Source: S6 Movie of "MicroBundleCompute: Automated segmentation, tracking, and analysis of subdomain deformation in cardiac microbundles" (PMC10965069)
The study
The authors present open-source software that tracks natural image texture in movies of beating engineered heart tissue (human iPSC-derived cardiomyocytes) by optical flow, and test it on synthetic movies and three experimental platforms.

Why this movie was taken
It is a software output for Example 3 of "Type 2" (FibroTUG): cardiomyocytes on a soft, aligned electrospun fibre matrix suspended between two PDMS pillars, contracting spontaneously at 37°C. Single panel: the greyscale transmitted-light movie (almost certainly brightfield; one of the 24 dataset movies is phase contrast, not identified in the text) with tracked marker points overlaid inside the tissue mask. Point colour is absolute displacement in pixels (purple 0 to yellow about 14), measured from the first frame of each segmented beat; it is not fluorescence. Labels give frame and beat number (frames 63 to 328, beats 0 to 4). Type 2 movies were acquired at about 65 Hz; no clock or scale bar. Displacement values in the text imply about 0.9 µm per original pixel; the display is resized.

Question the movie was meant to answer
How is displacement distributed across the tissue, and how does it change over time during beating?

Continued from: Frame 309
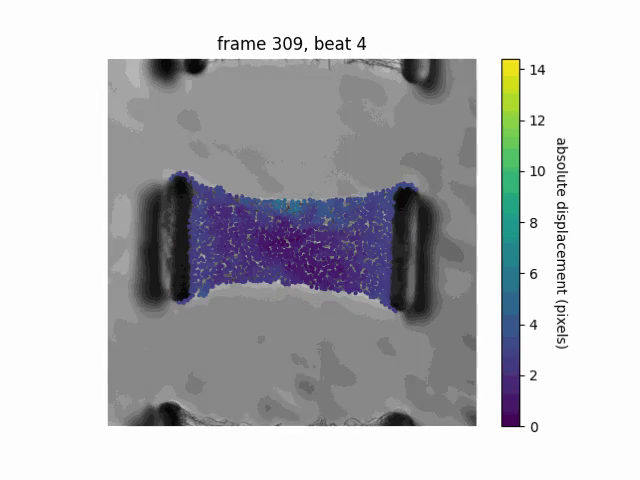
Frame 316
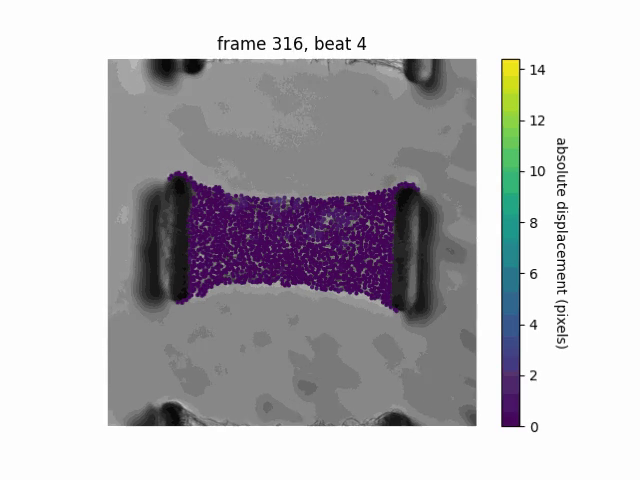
The cardiomyocytes complete their fifth relaxation and the tissue returns to diastole. Tissue beside the pillars falls from about 2 µm to roughly 1 by frame 311 and under 0.5 by 313, then holds still. Elastic recoil fades as pillars and fibres near rest length, while the last cross-bridges probably detach and calcium returns to its diastolic level. Recovery from peak again takes about 0.15 s. For a fifth time the ends come back almost to their start, so five loading cycles leave no obvious lasting stretch, slippage or fatigue.

The mid-upper edge drops from about 3.5–4 to 1 µm over the same four frames, giving up more travel than the ends because it had more left to lose. This is the tail of its delayed recovery. It also moved ahead of the ends in early contraction, so an edge that is compliant at low load and cells nearby that relax late probably both contribute.

The edge spot then stays near 1 µm and the inner patch near 0.5, mostly tracking error as after earlier beats.

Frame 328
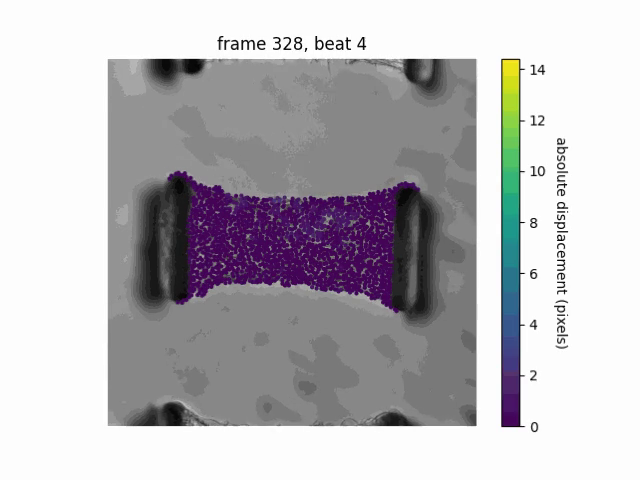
The cardiomyocytes stay in diastole, with both pillars still and nearly all tissue under 1 µm for another 0.18 s or so. With firing about every 53 frames, the next contraction would be due only around frame 344, so this silence is ordinary rest, not arrest. Pacemaking currents are probably moving some cells toward threshold while calcium stores stay filled. The neighbouring tissue on the lower side contracts during this same rest, drawing its pillars inward, so each tissue keeps its own rhythm.

The inner patch holds its small reading without recovering and the mid-upper edge spot fades only slightly, again favouring tracking error.

Across five beats, displacement has grown from a nearly still oblique region toward both pillars, with inward cinching at the free edges, and the pattern has repeated closely. That fits a regularly paced, well-coupled tissue whose fixed arrangement of cells, fibres and pillars sets where it moves. The still region is a balance point of opposing pulls, not inactive cells: strain mapped from the same recording shows it shortening by about 4%. Calcium imaging would be needed to compare its activation with that of its neighbours.

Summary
Human iPSC-derived cardiomyocytes pace themselves and shorten together on an aligned fibre mat, pulling two flexible pillars inward. Generally, excitation spreads through gap junctions, calcium activates myosin, and calcium removal lets stored elastic energy re-lengthen the sarcomeres; none of these molecular steps is imaged here.

Over about 4.1 s (frames 63–328, at 65 Hz) the tissue beat five times, about every 53 frames (0.82 s, 73 beats per minute). Contractions began near frames 77, 130, 184, 237 and 291. Each took about 0.2 s to peak, near frames 90, 143, 197, 250 and 303, with tissue beside the pillars travelling about 10–11 µm. The tissue shortened by about 6% and its middle narrowed by 5–7%. Relaxation took about 0.15 s, and its fastest phase was about twice as fast as the rise. Both ends then returned almost to their start and rested about 0.4 s, so I see no obvious fatigue or lasting stretch.

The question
Displacement is uneven, and its pattern repeats. It is lowest in an island within an oblique band, nearer one pillar, and climbs toward both ends, peaking near 12 µm at one upper corner (frames 142, 194, 303). The mid-upper edge moves early, mostly inward (80, 187), then the ends overtake it. In relaxation the gradients collapse (149, 309), leaving nearly all tissue under 1 µm (101, 207, 260, 328).

The movie answers this clearly for displacement over five beats in one tissue. It answers only partly which cells contract: its markers show magnitude without direction, and displacement is not strain. Residual readings of about 1 µm are mostly tracking error, because the tissue texture itself returns to within about 0.3 µm.

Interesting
The still island sits off-centre and drifts about 20 µm toward mid-tissue in every contraction. Strain mapped from the same recording shows it shortening by about 4%, so it is a balance point rather than a silent region. The shorter side contracts more per unit length, or is more compliant. I am confident of the position and drift, less of the cause. Calcium imaging, then passive stretch after blocking myosin, would separate activation from stiffness.

The upper edge both leads and lags. Narrowing reaches about half or more of its peak when lengthwise shortening has reached only a third, and interior width retraces nearly the same path in relaxation, which fits easy cinching at low load. The edge itself stays 1–2 µm further inward on the way back. Beneath it, one segment is first stretched about 2% lengthwise while its neighbour shortens, and the next segment lets go about 45 ms late, in all five beats. Local differences in timing or strength of contraction probably contribute. Confidence is moderate, because one segment's strain depends on few tracked points; calcium or voltage imaging and sarcomere imaging there would test it.

Neighbouring tissues, whose pillars are partly in view, beat on their own schedules. Both repeat about every 51–52 frames (0.79 s), slightly faster than this tissue, and the delay of the upper one behind it shrinks from about 16 to 9 frames over the movie. Each tissue therefore follows its own pacemaker, without shared entrainment to this one. Confidence is high that this tissue is not locked to its neighbours; longer recordings would show whether the two neighbours, which differ little in period, influence each other.

